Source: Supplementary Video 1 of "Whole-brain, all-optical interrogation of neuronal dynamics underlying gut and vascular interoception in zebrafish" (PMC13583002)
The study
The authors load light-sensitive caged nutrients into the gut or bloodstream of awake 7–8 day old zebrafish larvae, release them with a UV beam, and image neurons across the brain and nodose ganglion by light-sheet microscopy.

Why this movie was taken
It is the example recording for gut release; the text cites it for caged glucose. One fish, trial-averaged. Almost all neurons express a nuclear calcium indicator (Tg(elavl3:H2B-jGCaMP7f); the label shortens this), brighter when calcium rises. Grey shows the brain; the red-orange overlay is not defined, but probably marks fluorescence change (ΔF/F). Left: maximum-intensity projections from the front (top), above (large) and side. Right: area postrema (AP), parabrachial nucleus (PBN) and nodose ganglion, each with a zoom. Scale bars are 15 to 100 µm, as labelled. Playback is 15x; volumes were taken at one to three per second. The UV stimulus comes near the start, marked top left; no clock is visible in the frames seen.

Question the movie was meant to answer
Does neuronal activity change after nutrient release in the gut, and if so where, when and for how long?

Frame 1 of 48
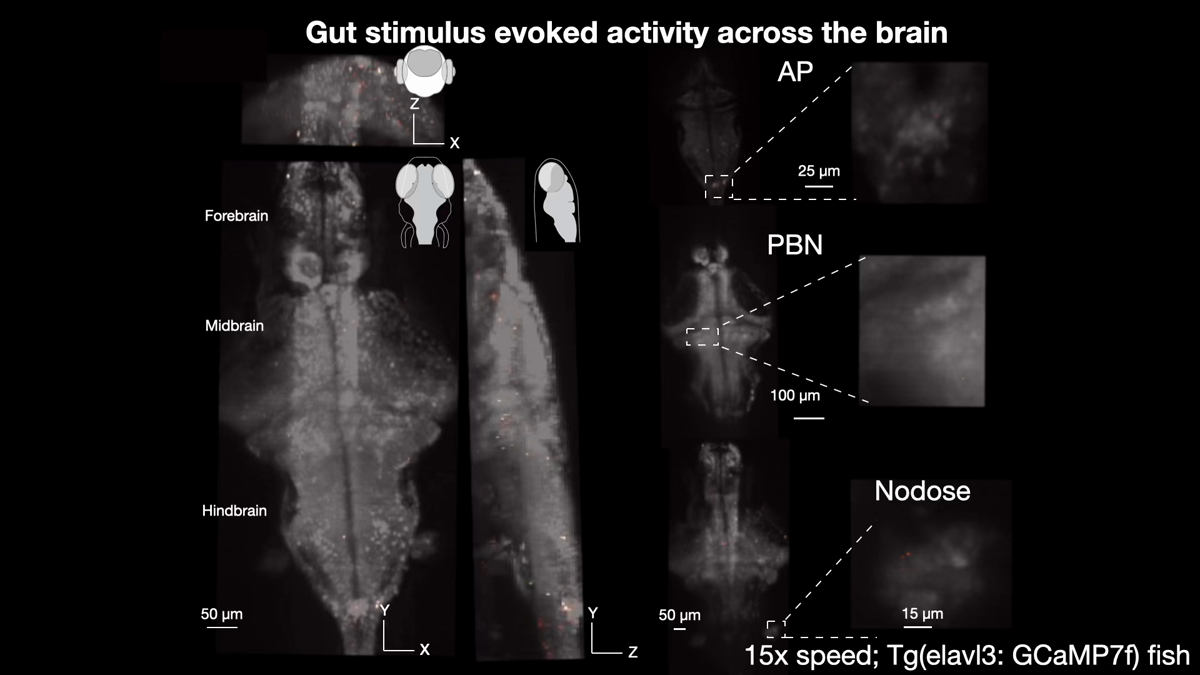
In this larva, the brain monitors the gut through a route that fish share with other vertebrates. In other work, enteroendocrine cells in the gut lining sense nutrients and excite vagal sensory neurons, whose cell bodies sit in the nodose ganglion outside the brain. Their axons enter the caudal hindbrain near the area postrema, which also samples blood-borne signals, and visceral information is relayed forward to the parabrachial nucleus and on to the forebrain. The experiment will uncage a nutrient, probably glucose, inside the gut and ask which of these stations respond, in what order and for how long. Because H2B-jGCaMP7f sits in nuclei, it marks individual cell bodies but reports calcium with a lag, smoothing over single spikes.

For now the system appears to be at rest, with no UV mark showing. Neurons from forebrain to hindbrain show basal indicator fluorescence, while the presumed ΔF/F signal is confined to scattered points, some of them near the caudal hindbrain. The area postrema cluster is resolved with only faint specks of signal, the parabrachial region is almost silent, and the nodose ganglion has one or two small spots. This scatter probably reflects spontaneous firing or residual noise, since trial averaging suppresses activity not locked to the stimulus.

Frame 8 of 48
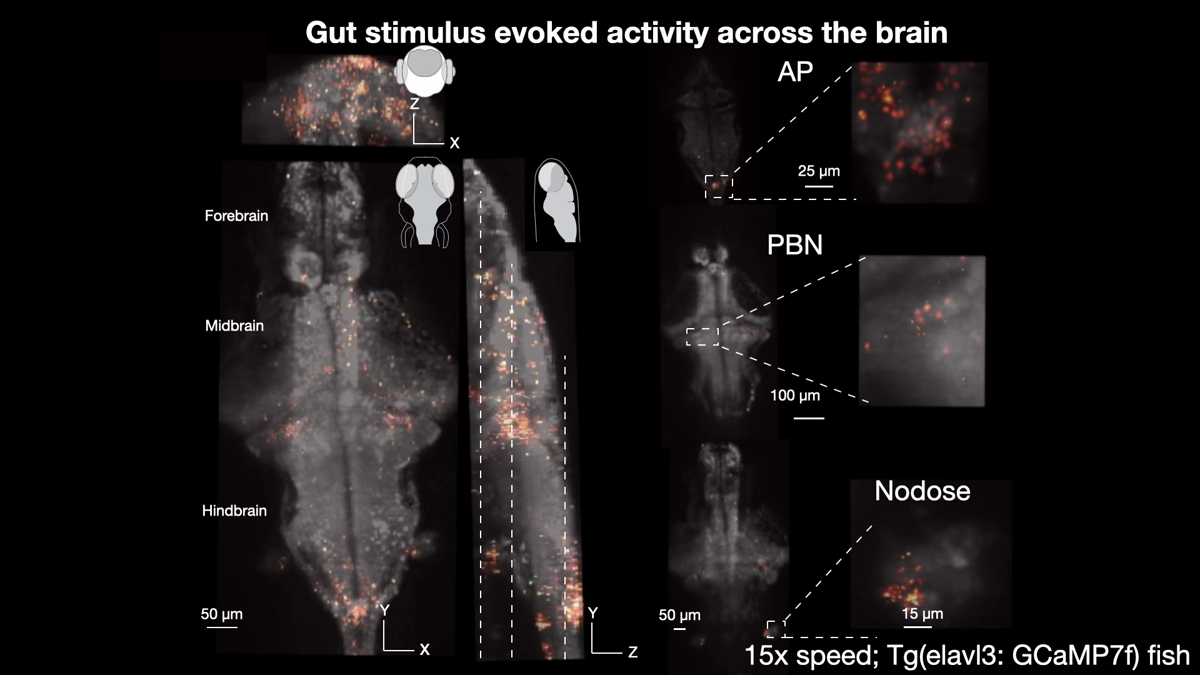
The larva's visceral pathway has switched on after the UV release, in two phases. While UV was on, scattered neurons along the midbrain midline, in the tectum and at the edge of what are probably the habenulae brightened, and so did a small deep group at the hindbrain–spinal border. The parabrachial region stayed silent, and the area postrema and nodose showed only faint specks. That early anterior activity is probably at least partly a response to the UV itself: in other larvae, light evokes responses in the habenula and anterior thalamus (PMC5670518). Only a UV-only control could separate this.

With UV off, many area postrema neurons and their caudal hindbrain neighbours now carry strong signal, a compact group is active in the magnified nodose ganglion, with a weak start in its partner on the other side, and clusters have appeared on both sides near the midbrain–hindbrain border, including the parabrachial region. The delay and location fit nutrient signals passing from gut to vagal neurons, then hindbrain and parabrachial targets. Only part of the nodose responds, possibly its gut-innervating cells. All three stations are already on in the first view after UV, and nuclear calcium lags, so their order cannot be established.

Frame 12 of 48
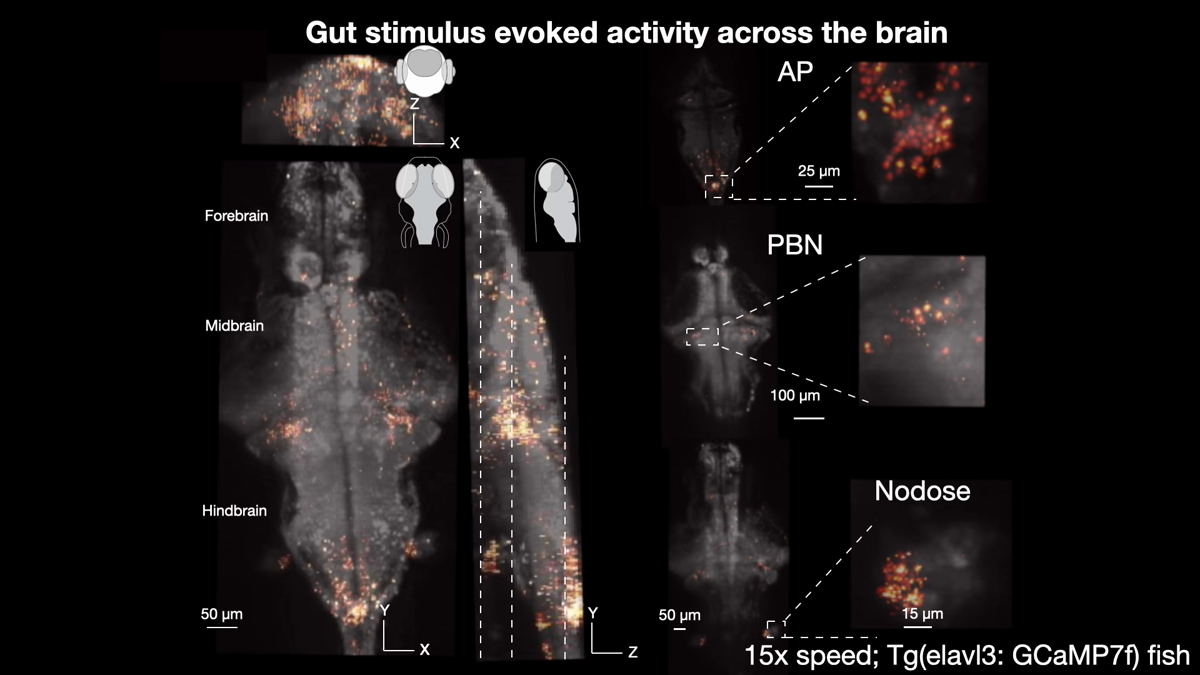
The gut-evoked response is still building with the UV off, both by recruiting neurons and by driving active ones harder. In the area postrema, cells that were weak or silent have filled in the midline cluster, and several earlier responders are brighter. The magnified nodose group has grown from a loose patch into a dense cluster, and the ganglion on the other side has joined strongly, so more vagal neurons respond than it first seemed, though neighbouring tissue stays quiet. The parabrachial region gains cells as well as brightness, going from about half to most of the sparse set that can be resolved there, which still fits a selective relay target.

A continued rise without UV suggests lasting drive, probably from released nutrient still acting on gut sensory cells, although slow nuclear calcium would stretch even a brief burst. Direct sensing of absorbed nutrient by the area postrema is also possible. In the midbrain, some cells that lit during UV are already fading while a short row of new cells appears beside the midline. The early anterior cells therefore behave differently from the visceral stations, as a light response would, but the new row shares the timing of the gut response and could belong to it.

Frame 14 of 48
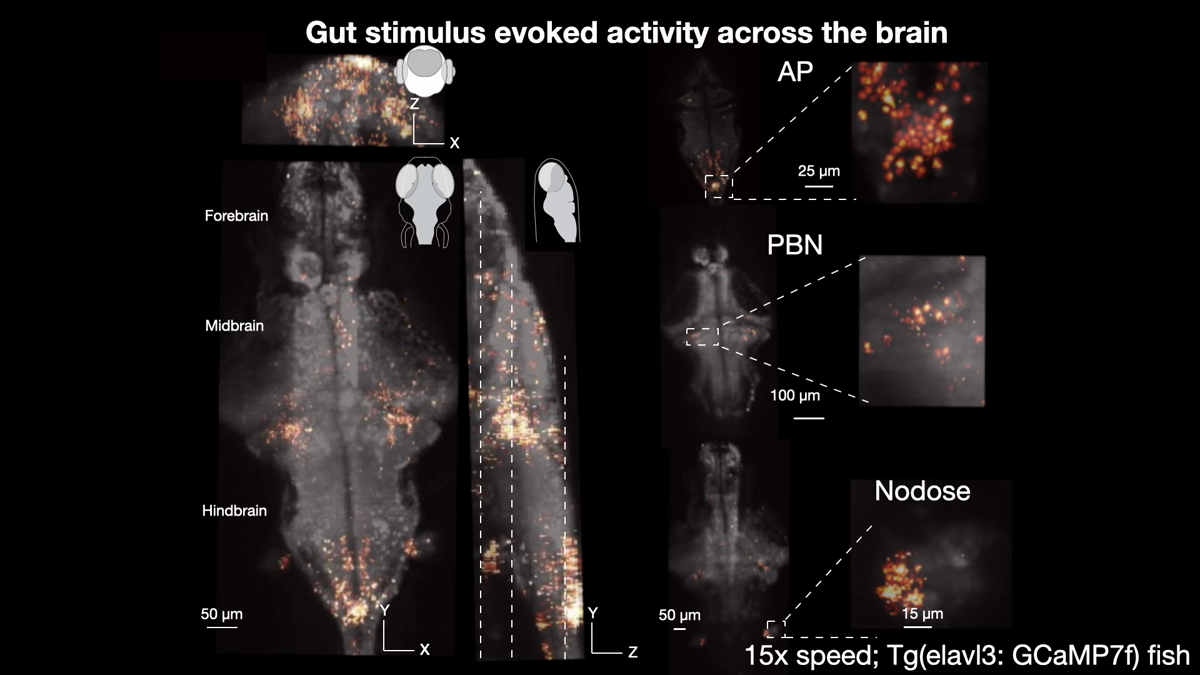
The area postrema and nodose are now being driven harder with little further recruitment, while recruitment moves to the hindbrain ahead of them. Paired columns of neurons flanking the caudal hindbrain midline, just rostral to the area postrema, go from partly lit to nearly complete; they may be vagal sensory or motor neurons receiving the input relayed from the ganglion. In the area postrema, almost every responding cell was already active, and the main change is higher nuclear calcium. Cells in the midline core and along its caudal edge, dimmer than several flanking neurons before, are narrowing the gap. These later cells may receive input through an extra synapse, respond to absorbed nutrient, or simply have slower calcium dynamics; the movie cannot separate these. The nodose group has also brightened within the same footprint, suggesting that its responsive subset is largely set.

In the parabrachial region the main cluster strengthens modestly while the smaller group nearby roughly doubles its signal as more of its cells join. This would fit a downstream target integrating sustained hindbrain input, although weak cells crossing the display threshold would look the same. Among the anterior cells, those that lit during UV are dimming while the later midline row brightens. No visceral station has begun to decline.

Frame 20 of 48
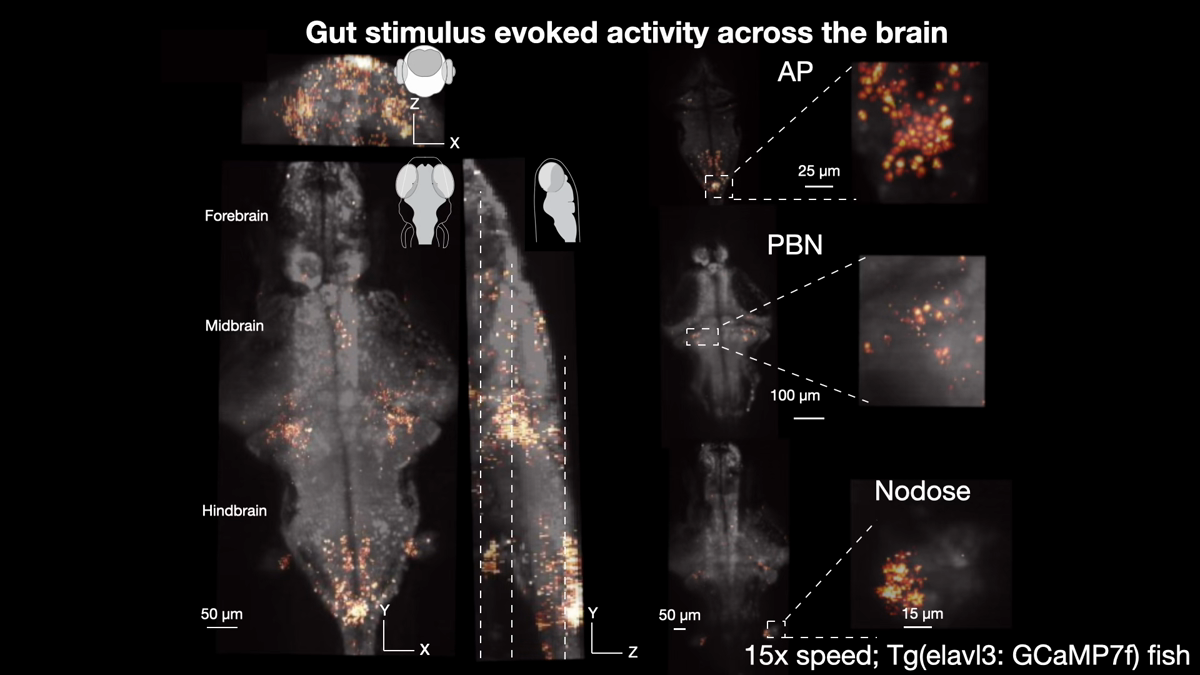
The visceral response completes its rise and levels off. The paired columns beside the caudal hindbrain midline fill in early in this interval and then hold, while the area postrema and nodose ganglion keep essentially the same active cells at similar nuclear calcium. Calcium entry and clearance are therefore roughly balanced. In the parabrachial region, the smaller group strengthens a little further while the main cluster is level or slightly past its peak, so the two groups do not peak together; the smaller one may integrate its input more slowly.

Because nodose neurons stay active alongside their presumed central targets, the simplest reading is that gut sensory input continues, probably while nutrient or enteroendocrine signalling lasts. Recurrent hindbrain activity or slow transmitters could also help hold the central response, and slow decay of the nuclear signal could make falling activity look steady for a time. The anterior cells that lit during UV keep fading, with about half still visible, while the midline row that appeared after UV largely persists. If light caused the early set, its response decays across the visceral plateau, and the later row remains a candidate for a gut-related contribution.

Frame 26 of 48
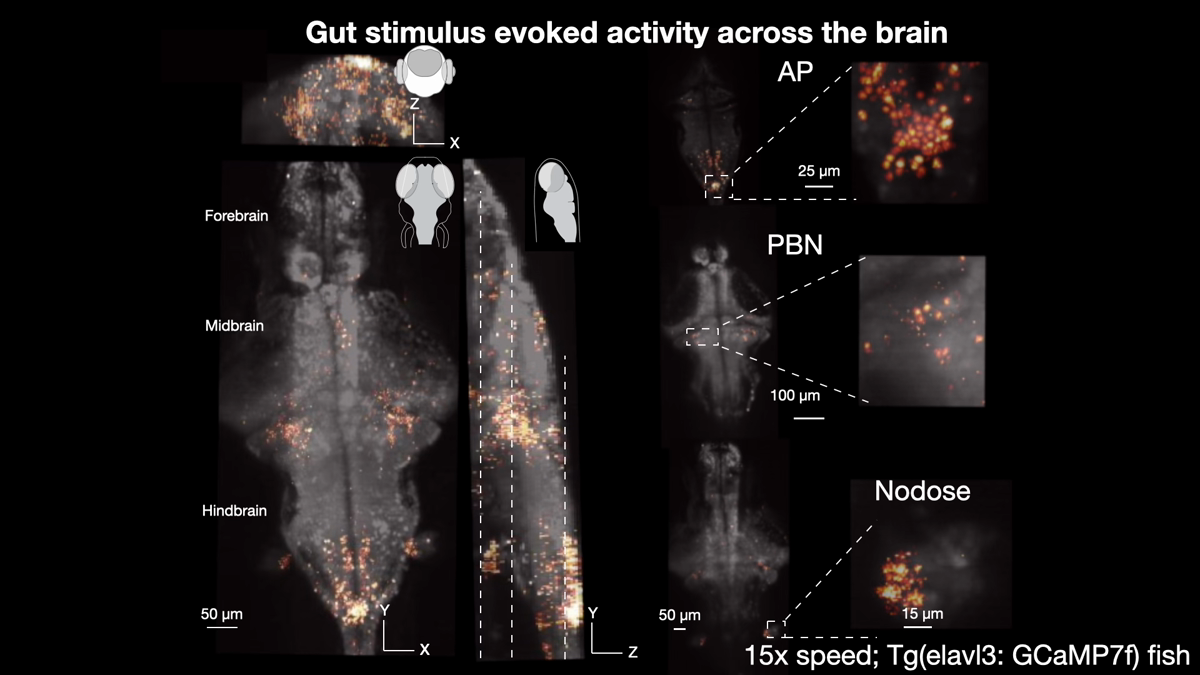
The visceral response is passing from plateau into an uneven decline that appears first at the parabrachial level. Around the midbrain–hindbrain border, including the parabrachial region, signal falls by roughly a fifth: the brightest cells persist while several weaker ones fade and a few drop out. The area postrema, the caudal hindbrain columns and the nodose group keep all or nearly all their active cells and lose little calcium.

The targets are therefore starting to fade while the sensory ganglion that presumably drives them is almost unchanged. Synaptic depression, adaptation or inhibition between hindbrain and parabrachial region could explain this, or gut drive may have fallen too slightly to show in the ganglion while weakly driven parabrachial cells drop below the display threshold. The area postrema's steadiness needs no special support, since its possible vagal input is equally steady. The anterior midbrain cells are also fading by about a fifth, so they are no longer holding level.

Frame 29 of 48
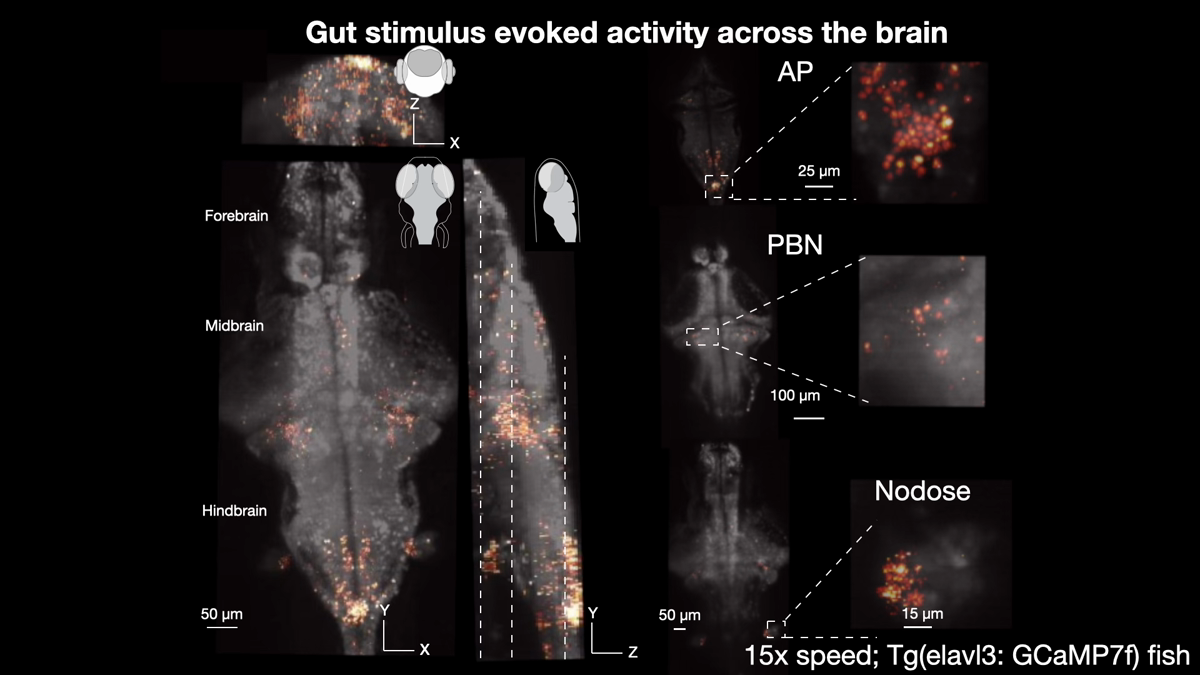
The visceral response is now clearly declining at every station, fastest at the parabrachial level. In the area postrema the fall comes from each neuron's calcium dropping, not from cells dropping out: its midline cluster keeps its membership, but many cells are dimmer while a few along one flank stay strong. The nodose group dims within its footprint by a similar share. The parabrachial region loses more, with its main cluster weaker and a few faint cells gone, and the larger groups on both sides of the midbrain–hindbrain border thin out together to about half of their earlier signal.

The matching fall of the nodose and area postrema fits waning gut drive, probably from nutrient clearance or sensory adaptation, and gives no sign that the area postrema is sustaining itself. The parabrachial region's steeper fall suggests an added loss between hindbrain and parabrachial neurons, or simply weaker cells reaching the display threshold. Because nuclear calcium lags, firing probably began to drop earlier. The midbrain midline cells have lost about half of their signal, so their decline now overlaps that of the visceral stations and timing alone does not set them apart.

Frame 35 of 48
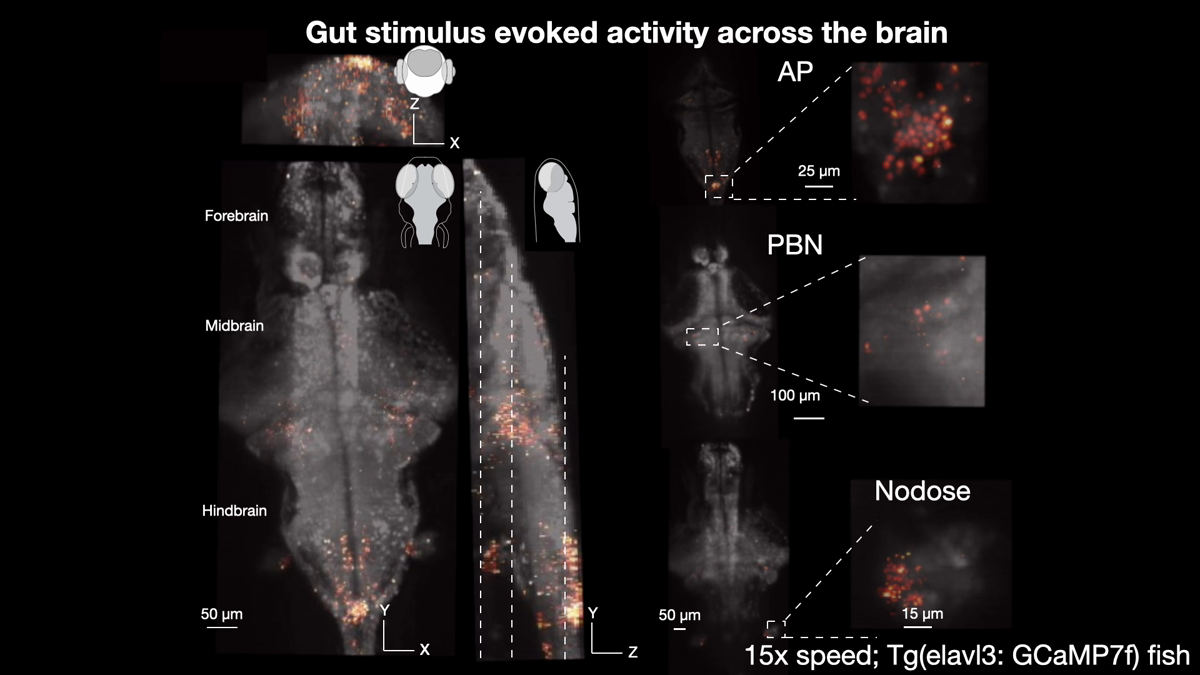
The visceral response keeps decaying steadily, with nodose and area postrema still falling together and the parabrachial region further ahead. The nodose neurons have lost most of their strongest signal and the group looks sparser within the same footprint. The area postrema has come down to a similar fraction of its own peak: its midline core is dimmer but still almost fully populated, and a few flank cells and one caudal cell remain strong. The parabrachial region retains a few weak cells of its main cluster, while its smaller group is almost gone.

Falling calcium in the sensory ganglion supports waning gut drive. The area postrema keeps more cells visible, but relative to its peak it hardly outlasts the ganglion, so self-sustaining hindbrain activity is not needed to explain it. The few strong flank cells could have extra drive, slower calcium clearance or simply larger initial responses.

The midbrain midline cells have now nearly faded out, ahead of the hindbrain. Those lit during UV were largely gone earlier, and the row that appeared afterwards has followed the visceral decline, so this late fading says little about light; all were weak and would reach the display threshold sooner.

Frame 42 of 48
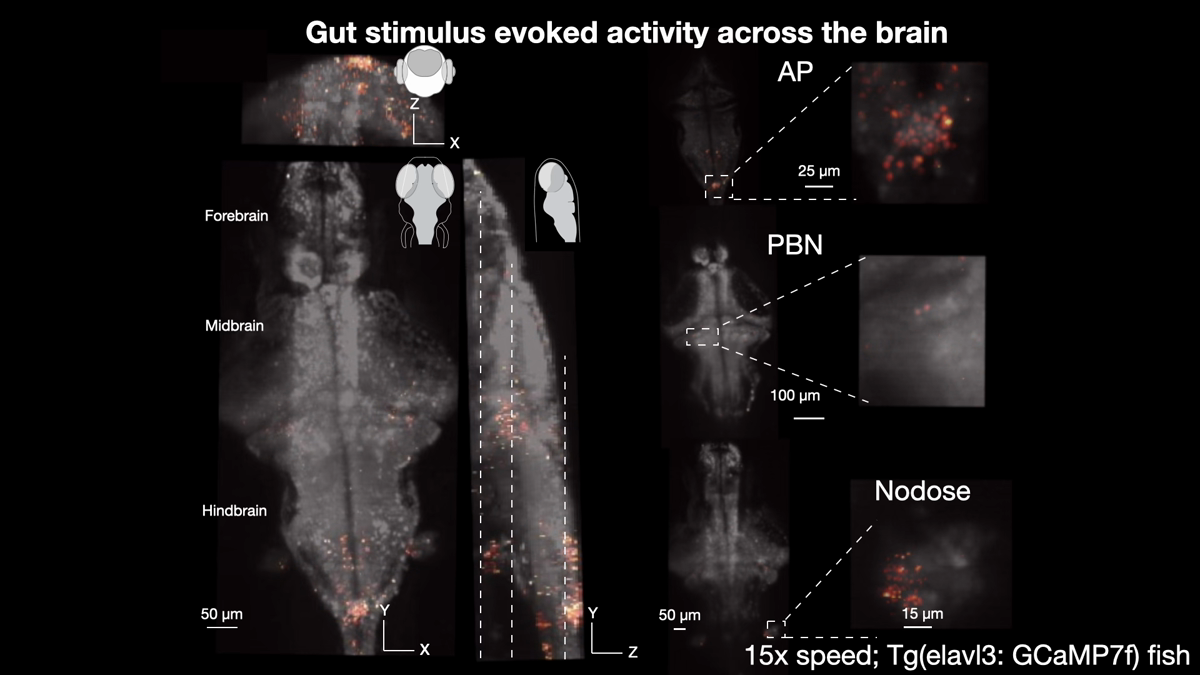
The visceral response is fading unevenly, with the parabrachial relay falling silent before the sensory ganglion that presumably feeds it. The parabrachial region loses most of its remaining cells early in this interval and ends with two or three weak ones. The larger groups at the midbrain–hindbrain border thin as well, almost to nothing on one side while a small cluster lasts on the other. The magnified nodose group becomes sparser and then steadies with a clear set of active cells, so some gut drive probably continues. Parabrachial neurons may need strong, convergent hindbrain input to fire. Their weaker responses would reach the display threshold first, but parabrachial cells that matched nodose cells in brightness before the decline have also faded out, so threshold alone does not explain the gap.

In the area postrema, midline core and most caudal cells are now dimming, with some dropping out, while several cells along one flank keep more of their signal and one stays strong. The area postrema is not outlasting the nodose: residual vagal input and slow nuclear calcium decay could explain what remains. The paired caudal hindbrain columns fade with it.

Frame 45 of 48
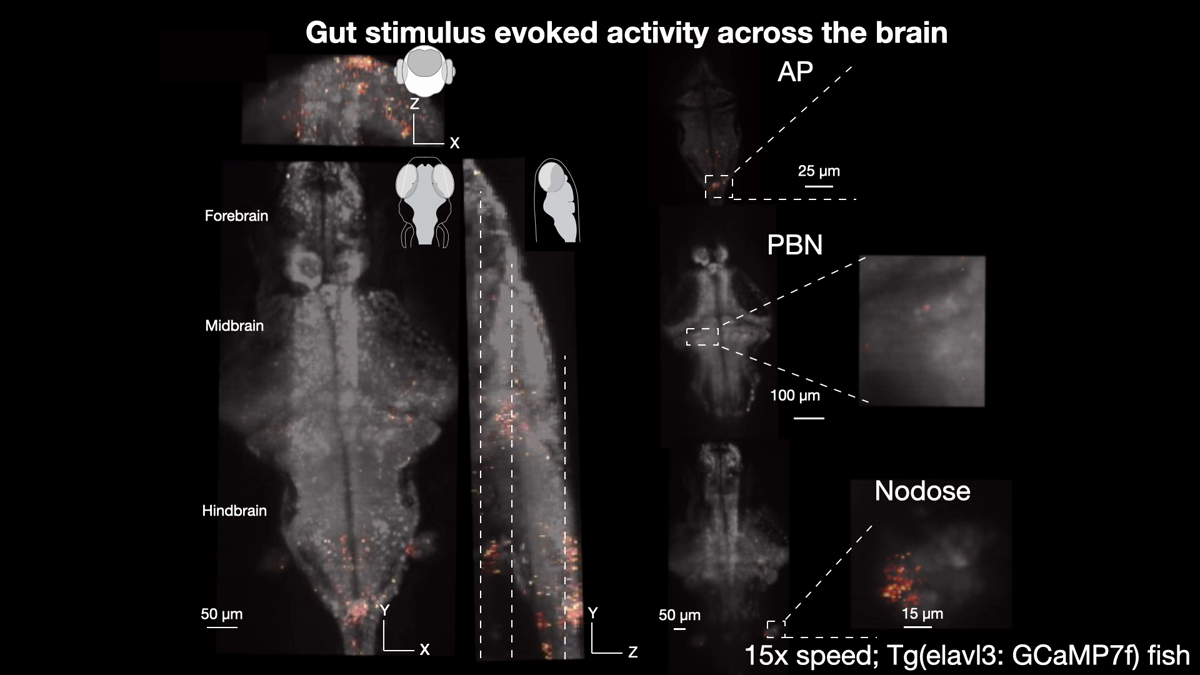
The visceral response has reached a low tail, in which the nodose and caudal hindbrain stay active while the parabrachial region is nearly silent. Its central pair of cells has shrunk to one clear neuron and a barely visible partner, and the small cluster on one side of the midbrain–hindbrain border is thinning slightly. The magnified nodose group looks fuller and brighter within the same footprint, but the ganglion on the other side does not brighten, so this is more likely a fluctuation than renewed drive from the gut. If vagal input does persist, fading drive at the ganglion cannot alone explain the parabrachial silence; a relay threshold, hindbrain inhibition or synaptic depression could contribute, as could the parabrachial cells' weaker starting signal.

The area postrema keeps fading while its close-up lasts: it loses about a third of its remaining signal, more core cells drop out and a flank group persists. It falls while one ganglion brightens, so it does not follow that gain. The panel then goes blank, probably because its clip ends, since the whole-brain views still show active cells there. The response has therefore outlasted the UV by most of the recording, without a full return to baseline.

